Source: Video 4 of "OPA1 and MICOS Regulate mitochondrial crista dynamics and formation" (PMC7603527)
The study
The authors use fast live super-resolution imaging (Hessian structured illumination microscopy, Hessian-SIM), with electron microscopy of fixed cells, to study cristae, the internal membrane compartments of mitochondria. They compare normal cells with cells lacking various mitochondrial proteins.

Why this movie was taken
It shows live human HCT116 cells as the control for HCT116 cells lacking Yme1L, an inner-membrane protease, which are filmed separately. Mitochondria are stained with MitoTracker Green (250 nM, 15 min), shown here in greyscale; in these images the dye labels the cristae and the inner boundary membrane, the part of the inner membrane that lines the mitochondrion's edge. There is a single panel. Each super-resolution frame is built from nine raw 10 ms exposures and takes about 100 ms; the printed clock runs from 0.1 to 10.0 s over 100 frames. Scale bar 1 µm. A red arrowhead is present in the first frame; the legend does not say what it marks.

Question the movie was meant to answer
In control cells, how are the cristae arranged, and what, if anything, happens to their shape, position and relation to neighbouring membranes over ten seconds?

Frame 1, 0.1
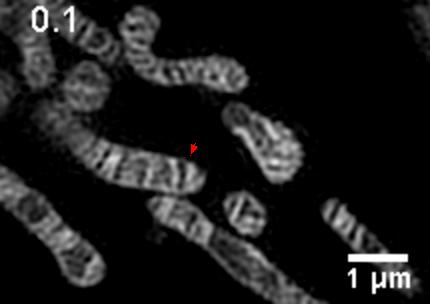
Each mitochondrion in this living HCT116 cell folds its inner membrane into cristae, which project into the matrix from the inner boundary membrane. In other work, cristae carry the respiratory chain and ATP synthase, whose dimers bend the crista rims, while MICOS and OPA1 hold the narrow junctions to the boundary membrane. Yme1L, present in these control cells, cleaves OPA1 and turns over other inner-membrane proteins, so the movie sets the baseline for asking whether cristae are fixed folds or rearrange within seconds.

At the start, the cristae are abundant and mostly cross the organelle's short axis, stained by MitoTracker Green as rungs that often reach both sides of the boundary membrane, with unstained matrix between them. Spacing is uneven: near the tip beside the arrowhead, separate cristae flank a clear matrix gap, whereas elsewhere they crowd together, and brighter bands may be several cristae too close to resolve. The arrangement also varies between mitochondria. The short, wide one has oblique and lengthwise membranes and a dim, crista-poor narrow end, and a slender neighbour has a stretch with mainly lengthwise membrane. Some of this probably reflects how each organelle meets the focal plane. One frame cannot show whether any crista is moving, fusing or dividing.

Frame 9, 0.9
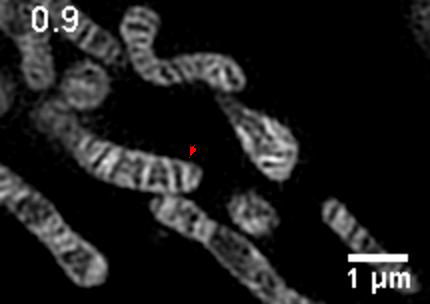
The inner membrane rearranges within a second, but unevenly, so these cristae are not rigid folds. The largest change is in the short, wide mitochondrion. Its blunt, crista-poor end draws into a tapered tip by about 0.5 s and lengthens toward a curved neighbour. At 0.7 an unstained gap still separates them; by 0.8–0.9 the dim tip meets the neighbour's edge near its end, with no gap left at this resolution. A motor or a tether to another organelle probably pulls it, although tilting through the focal plane could contribute. Contact is not fusion, and nothing shows that the two membranes join. In its wide end, crowded membranes resolve into two cross-wise cristae with a matrix gap between them, clear from 0.2–0.3 s and persistent. They may have separated or come into better focus.

Beside the arrowhead, the cristae stay mostly transverse and countable while their tilt and spacing shift and the tip draws back slightly. This suggests that they flex while staying anchored to the boundary membrane. The small round mitochondrion loses its sharp cristae only at 0.8–0.9 s as it shifts, more likely through rotation or motion blur than crista loss.

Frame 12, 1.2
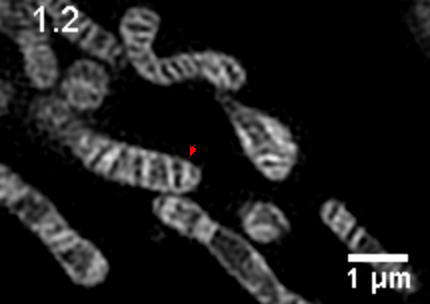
The small round mitochondrion keeps its inner-membrane folds while the whole organelle moves, which supports the earlier reading that its cristae were blurred rather than lost. It travels roughly 0.2 µm in 0.3 s, parallel to the slender neighbour and away from the arrowhead mitochondrion, with indistinct membranes at 1.0. By 1.1 its boundary membrane and internal folds reappear, and by 1.2 a curved crista spans its lower part. At about 0.7 µm/s it moves some 70 nm, most of a resolution length, while the raw exposures of one reconstructed frame are collected, enough to smear the cristae. The fold's new look could reflect rotation as well as remodelling; a motor or cytoplasmic flow may be driving the movement.

Elsewhere the layout holds. Beside the arrowhead, transverse cristae keep their order and matrix gap, with only slight changes in tilt. The paired cristae in the tapered mitochondrion also persist, and its narrow tip stays extended. In the slender neighbour, a crowded crista block still abuts a crista-poor stretch, so such differences along one organelle outlast these small movements. No clear crista fusion or division appears.

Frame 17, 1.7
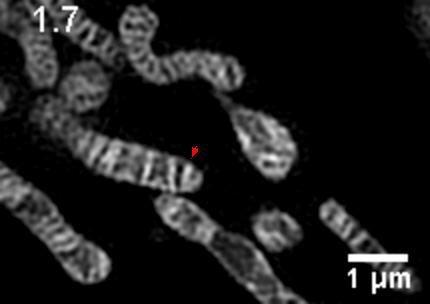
The transverse cristae keep their anchored order while their shapes shift within tenths of a second. In the curved mitochondrion that the tapered tip touches, the ladder-like rungs in its rounded end give way to a more net-like pattern by 1.7, and a clearer matrix gap appears near its opposite tip. Neighbouring cristae may be bending into contact, but a tilt of the organelle or unresolved overlap would look similar, so this does not establish fusion.

The small round mitochondrion keeps moving alongside the slender neighbour, by about 0.25 µm in 0.5 s, slower than before; the gap between the two stays near 0.3 µm, as if it followed a track running parallel to its neighbour. Its curved crista does not persist: an oblique fold is visible by 1.4 and a branched-looking membrane by 1.7. Rotation during transport could explain this as well as remodelling.

Beside the arrowhead, the bright cristae persist while the matrix gap nearest the tip narrows and reopens, consistent with flexing. The tapered tip, the paired cristae and the slender neighbour's crista-poor stretch remain.

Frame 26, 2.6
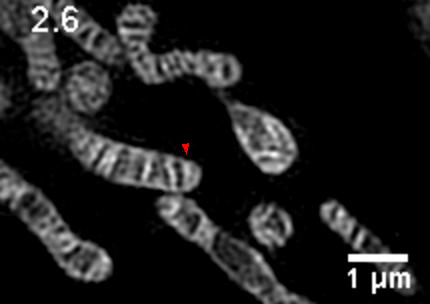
Neighbouring cristae now close up or spread apart over several tenths of a second while staying mostly transverse. In the tapered mitochondrion, the slit between the paired cristae shortens to a compact pocket by 1.8, stays open through 2.5, then flattens to a thin line at 2.6, as the wide end draws back about 0.1 µm. Beside the arrowhead, the cristae flanking the gap near the tip lean and come closer, but a thin matrix strip still separates them. Both pairs probably bend or slide along the boundary membrane; neither shows fusion.

The slender neighbour shows the opposite: its crowded block opens from about 2.1, leaving a clear matrix gap beside its junction with the crista-poor stretch. Unresolved cristae may have separated, though tilt could contribute.

The small round mitochondrion reverses after 1.9, retracing about 0.14 µm of its path alongside this neighbour, so its motion is not steadily directed. In the curved mitochondrion, rungs return in the rounded end, so the earlier net-like pattern was reversible, weakening the case for fusion there.

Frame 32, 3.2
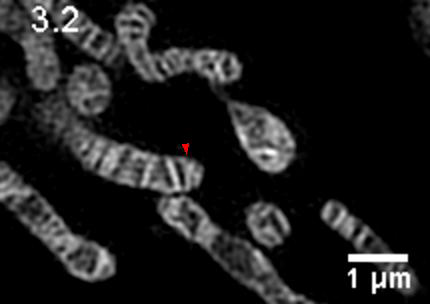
The cristae keep tilting between their anchored edges, and neighbouring folds now lean differently. Beside the arrowhead, the two brightest cristae persist, but by 3.2 they slant toward each other on the side facing the arrowhead and stay apart on the opposite side. The matrix gap nearest the tip remains. Their attachment sites probably shift along the boundary membrane, or the sheets bend; membrane contact is not resolved.

At the tapered end of the curved mitochondrion, a bright oblique crista becomes distinct from about 2.9, dividing matrix that looked more open into pockets. It could be a fold swinging into focus rather than a new crista. In the tapered mitochondrion, the thin line between the paired cristae reopens into an oval pocket at 2.9–3.1, slightly smaller by 3.2, so their close approach at 2.6 was reversible and did not fuse them along their length. The slender neighbour's gap also becomes more irregular, bordered by oblique and lengthwise membrane.

The mitochondrion near the clock loses its visible rungs by 3.2, probably by leaving focus rather than losing cristae.

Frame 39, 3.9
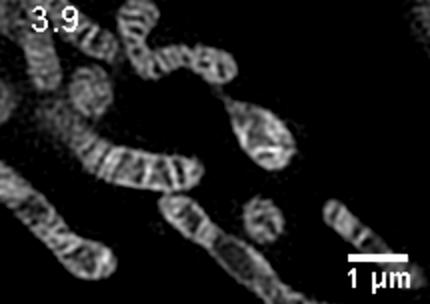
Cristae of the arrowhead mitochondrion keep their anchored order while the membrane between them changes (the arrowhead itself has gone from 3.4). The two brightest cristae still lean toward each other on the side where the arrowhead was, but by 3.7–3.9 thin oblique membranes are clearer in the matrix between them, which could be folds bending into the focal plane or faint bridges. The matrix gap nearest the tip stays open throughout, so these cristae have changed tilt for over a second without merging.

In the curved mitochondrion's tapered end, the bright oblique crista peaks around 3.4–3.5, then dims as the matrix pockets reshape and the tip draws back slightly. That fits a fold swinging through focus. The tapered mitochondrion's paired cristae still enclose a small pocket, so their apposition has not become full fusion.

The mitochondrion near the clock shows rungs again from 3.4, supporting the earlier reading of lost focus. The small round one drifts back another 0.1 µm alongside the slender neighbour without nearing it, and its folds change again, probably partly by rotation.

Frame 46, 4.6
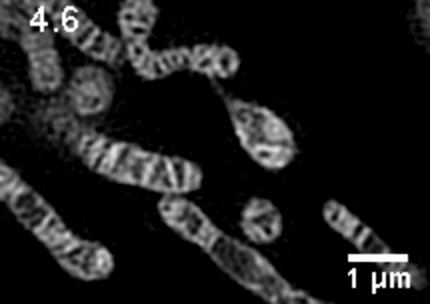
The cristae keep pivoting between their anchored edges, and the matrix gaps change shape as they do. In the arrowhead mitochondrion, the bright crista nearer the tip leans steeply by 4.1–4.3, widening the matrix gap on its tip side. By 4.6 that gap is thinner, with clearer membrane on its far side. The neighbouring bright crista stays more upright, so each fold probably shifts its attachment or bends independently. They remain close on the side the arrowhead marked, without resolved fusion.

In the curved mitochondrion's tapered end, oblique membranes give way by 4.6 to a cross-wise crista closing off a rounded matrix pocket. This could be remodelling or a fold tilting into view.

The small round mitochondrion stays nearly in place, yet an oblique fold sharpens from 4.2 and looks branched by 4.6, so transport blur alone does not explain its changes; rotation still could. The tapered mitochondrion's tip is now a faint thread whose signal still reaches its neighbour's edge, probably a drawn-out tubule in contact with it; whether the membranes or the matrix are continuous is not shown.

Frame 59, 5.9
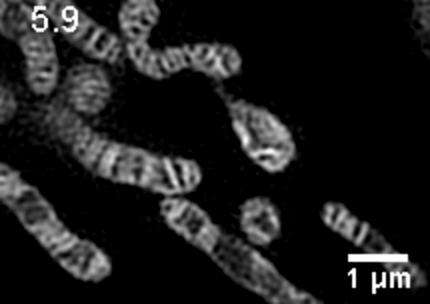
Single cristae now bow and fade from view while their neighbours stay put, so each fold appears to move largely independently. In the tapered mitochondrion, the matrix pocket between the paired cristae flattens into a longer slit by 5.0–5.2. It then opens as a lens beneath an increasingly arched crista at 5.3–5.7, before the arch flattens by 5.9. This reversible bowing suggests a flexible sheet held at its edges and argues against the earlier apposition having progressed to full fusion.

In the arrowhead mitochondrion, the bright crista nearer the tip persists, more tilted by 5.9, with its tip-side matrix gap open. Its bright partner stays distinct until 5.5, then blends into mottled membrane by 5.9. It may have tilted, left focus or joined adjacent cristae; merging is not resolved.

In the curved mitochondrion, oblique membranes replace the rounded matrix pocket by 5.7–5.9. The small round mitochondrion barely moves, yet its folds frame a wedge of matrix from 5.0 to 5.8, much as they did before it travelled at 0.1–0.7, then blur again. The same folds probably turned back into view, which favours rotation over lasting remodelling. The slender neighbour's crista-poor stretch endures.

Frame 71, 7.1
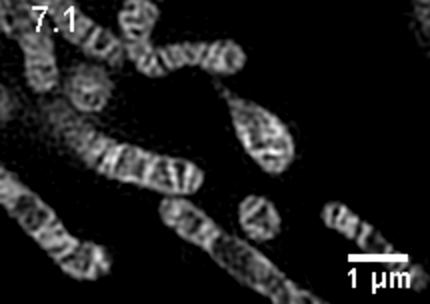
Cristae that seemed to have blended with their surroundings become distinct again, so their disappearance was reversible. In the arrowhead mitochondrion, the bright partner lost by 5.9 returns as a separate cross-wise fold from about 6.3 and persists to 7.1, which favours tilt or defocus over lasting fusion, although brief contact remains possible. Its neighbour nearer the tip stays continuous while the next crista tipward leans against it. Their matrix gap becomes a wedge by 6.5–6.9, open at one edge, then narrows by 7.1. Unequal shifts of the two attachment edges, or bending of the sheets, would produce this shape.

In the tapered mitochondrion, the crista arches again around 6.3–6.5, flattens by 6.9 and becomes irregular by 7.1, consistent with repeated flexing. Its thread fades where it meets the curved mitochondrion and shows a gap at 6.8, so the contact weakens or leaves focus. In the curved mitochondrion's tapered end, membrane encircles a matrix pocket from 6.7, perhaps a curved or tilted sheet. The small round mitochondrion shows a clear oblique crista spanning it at 7.1, whereas the slender neighbour's crista-poor stretch endures.

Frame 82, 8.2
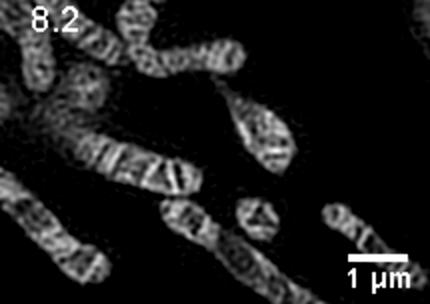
The cristae of the arrowhead mitochondrion again show that each fold can tilt without losing its identity. By 8.2 the two brightest cristae converge at the edge facing the tapered mitochondrion and splay at the opposite edge, so a triangular matrix pocket opens between them, while the gap on the tip side clears into a slit. Unequal shifts of their attachment sites, or bending of the sheets, would produce this; the apex may be a contact, but fusion is not resolved. Further from the tip, a tight crista pair hardly changes, while between it and the leaning fold fairly uniform membrane becomes a net of oblique strands from about 8.0, perhaps folds tilting into focus.

In the tapered mitochondrion, the arched crista settles by 8.2 into two nearly parallel transverse folds with a thin gap, further evidence that they had not permanently merged. The small round mitochondrion's folds frame a triangular matrix pocket from 7.2 onward, closely resembling its arrangement at 0.1–0.7 and 5.0–5.8, so this is a recurring view of a lasting architecture rather than single-frame blur. The slender neighbour's crista-poor stretch endures.

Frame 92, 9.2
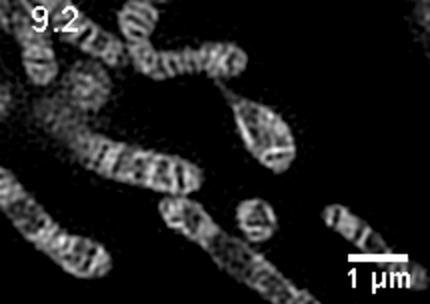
The leaning cristae of the arrowhead mitochondrion pull apart again, so their close approach was reversible. Their triangular matrix pocket persists through 8.7. Its apex then widens from about 8.8, leaving two nearly parallel transverse folds by 9.1–9.2, with finer membrane between them and the tip-side gap still open. One fold's attachment has probably slid along the boundary membrane, or its sheet has straightened; any contact at the apex did not last. Further from the tip, the previously stable tight pair loses definition by 8.7–9.0, perhaps by tilting or defocus.

In the mitochondrion on the opposite side of the arrowhead mitochondrion from the tapered one, a matrix pocket near the tip rounds up by 8.4. Membrane then appears inside it, and a net fills it by 9.0, while the bright crista on its tip side stays throughout. Folds may be bending inward or rotating into focus; new cristae are not shown.

The small round mitochondrion's triangular pocket gives way to stacked cross-wise folds by 8.9–9.0. The tapered mitochondrion still has paired folds around a slit at 9.2.

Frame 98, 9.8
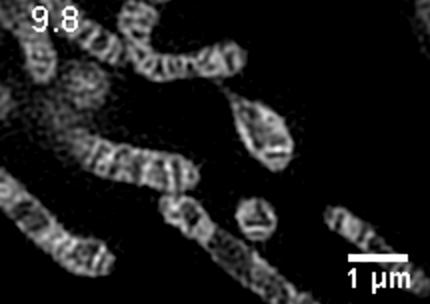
The cristae keep flexing up to the end of the recording, without a lasting merger or division. In the arrowhead mitochondrion, the bright crista nearer the tip sharpens into a continuous transverse fold with a clear tip-side slit by 9.4–9.6, then looks beaded and dimmer at 9.7–9.8 as the slit thins. Its partner dims and blends into mottled membrane by 9.6–9.7, much as it did before its earlier return, so tilt or defocus is again more likely than fusion.

In the slender neighbour, the crowded block opens into an oval matrix pocket by 9.7–9.8, probably as its cristae bow apart, while the crista-poor stretch endures. Rungs along the curved mitochondrion's bend become well separated from about 9.4, as those in its rounded end lose their ladder order. The slit in the tapered mitochondrion narrows and reopens by 9.8. The small round one again shows an angular pocket above a cross-wise fold, so its arrangement also recurs.

Over these ten seconds, then, control cristae stay largely transverse while individual folds tilt, bow and approach reversibly.

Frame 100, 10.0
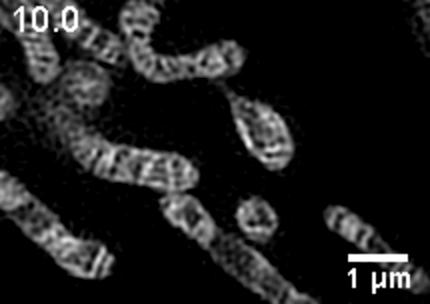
The recording ends with the cristae still changing shape, but 0.2 s is too short to establish a new event. In the mitochondrion on the opposite side of the arrowhead mitochondrion from the tapered one, the bright crista near the tip goes from beaded at 9.8 to a nearly continuous transverse fold at 10.0, with a parallel fold on its tip side and a matrix slit between them. The sheet has probably straightened or tilted upright.

Elsewhere folds lose definition. The tapered mitochondrion's slit breaks up among oblique membranes, and the small round one's cross-wise fold becomes irregular. In the arrowhead mitochondrion, the bright crista thins and lengthwise strands appear to meet it, perhaps through bending, overlap or brief contact. The slender neighbour keeps its matrix pocket and crista-poor stretch.

These control cristae therefore combine a persistent regional layout with rapid, often reversible flexing. Brief membrane contacts, and even short-lived fusion, remain possible below this resolution.

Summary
Mitochondria in this control HCT116 cell fold their inner membrane into cristae that mostly span the short axis, with unstained matrix between them. In other work, MICOS and OPA1 hold crista junctions, and Yme1L, present here, processes OPA1 (PMC6321463). Over ten seconds individual folds moved while the regional layout largely held.

The short, wide mitochondrion drew its crista-poor end into a tapered tip by 0.5 s, which met the curved mitochondrion's edge by 0.9 s. The gap between its paired cristae shortened by 1.8 s, thinned at 2.6 s and reopened by 3.1 s; the pair arched at 5.3–5.7 s and lay nearly parallel again at 8.2 s. In the mitochondrion marked by the arrowhead (shown until 3.3 s), bright cristae tilted, and one blended into its surroundings at 5.9 s and was distinct again from 6.3 s. The pair converged around a triangular matrix pocket at 8.2 s and was nearly parallel by 9.1 s. The small round mitochondrion moved 0.6 µm alongside the slender one between 0.7 and 1.9 s and then partly back, yet showed a similar triangular arrangement at 0.1–0.7, 5.0–5.8 and 7.2–8.7 s. The slender neighbour kept its crista-poor stretch throughout. These changes suggest flexible sheets with edges that probably slide along the boundary membrane, although rotation or defocus could explain some of them.

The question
The movie answers this partly. It clearly shows the arrangement: mostly transverse cristae, unevenly spaced, with oblique or lengthwise membrane in some mitochondria (0.1, 1.7 s). It also shows that cristae are not static: folds tilt, bow and change spacing within tenths of a second, often reversibly (2.6–3.1, 4.6, 5.3–5.9, 8.2, 9.1 s).

Neighbouring cristae come close, and some may touch at an apex (8.2 s) or through lengthwise strands (10.0 s). In other work, cristae and their junctions approach, appear to merge and part again within seconds, in a MICOS-dependent way (PMC8301002). Here fusion and division are not established, because tilt, focus and resolution could produce the same images. Without the Yme1L-deficient cells, this movie cannot show what the protease contributes.

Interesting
The tapered mitochondrion keeps a thin extension from about 0.5 to 10.0 s. Its stain reaches the curved mitochondrion from about 0.9 s, fading at 5–8 s with a gap at 6.8 s, then strengthening again. It could be a motor-pulled tubule or a tethered bridge. I am confident that it persists and touches at this resolution, but not that it joins the two. Photoactivating a matrix fluorophore in one partner would test for exchange; labelling microtubules and ER would test for pulling or tethering.

The slender neighbour's crista-poor stretch abuts a transverse-crista region throughout, perhaps because MICOS is patchy or nucleoids occupy the matrix there, as they do in most crista-free voids in HeLa cells (PMC6712041). I am fairly sure of the difference, less of its cause, since the sheets may lie in another plane, or two mitochondria may abut end to end. Three-dimensional imaging with MIC60, TFAM and outer-membrane labels could decide.

Opposite edges of one crista seem to shift unequally (6.5–6.9, 8.2–9.1 s), which could mean its junctions move independently. My confidence is moderate. Tracking labelled MIC60 alongside the membrane would test this, and acute ATP depletion would ask whether the motion needs energy or is thermal.

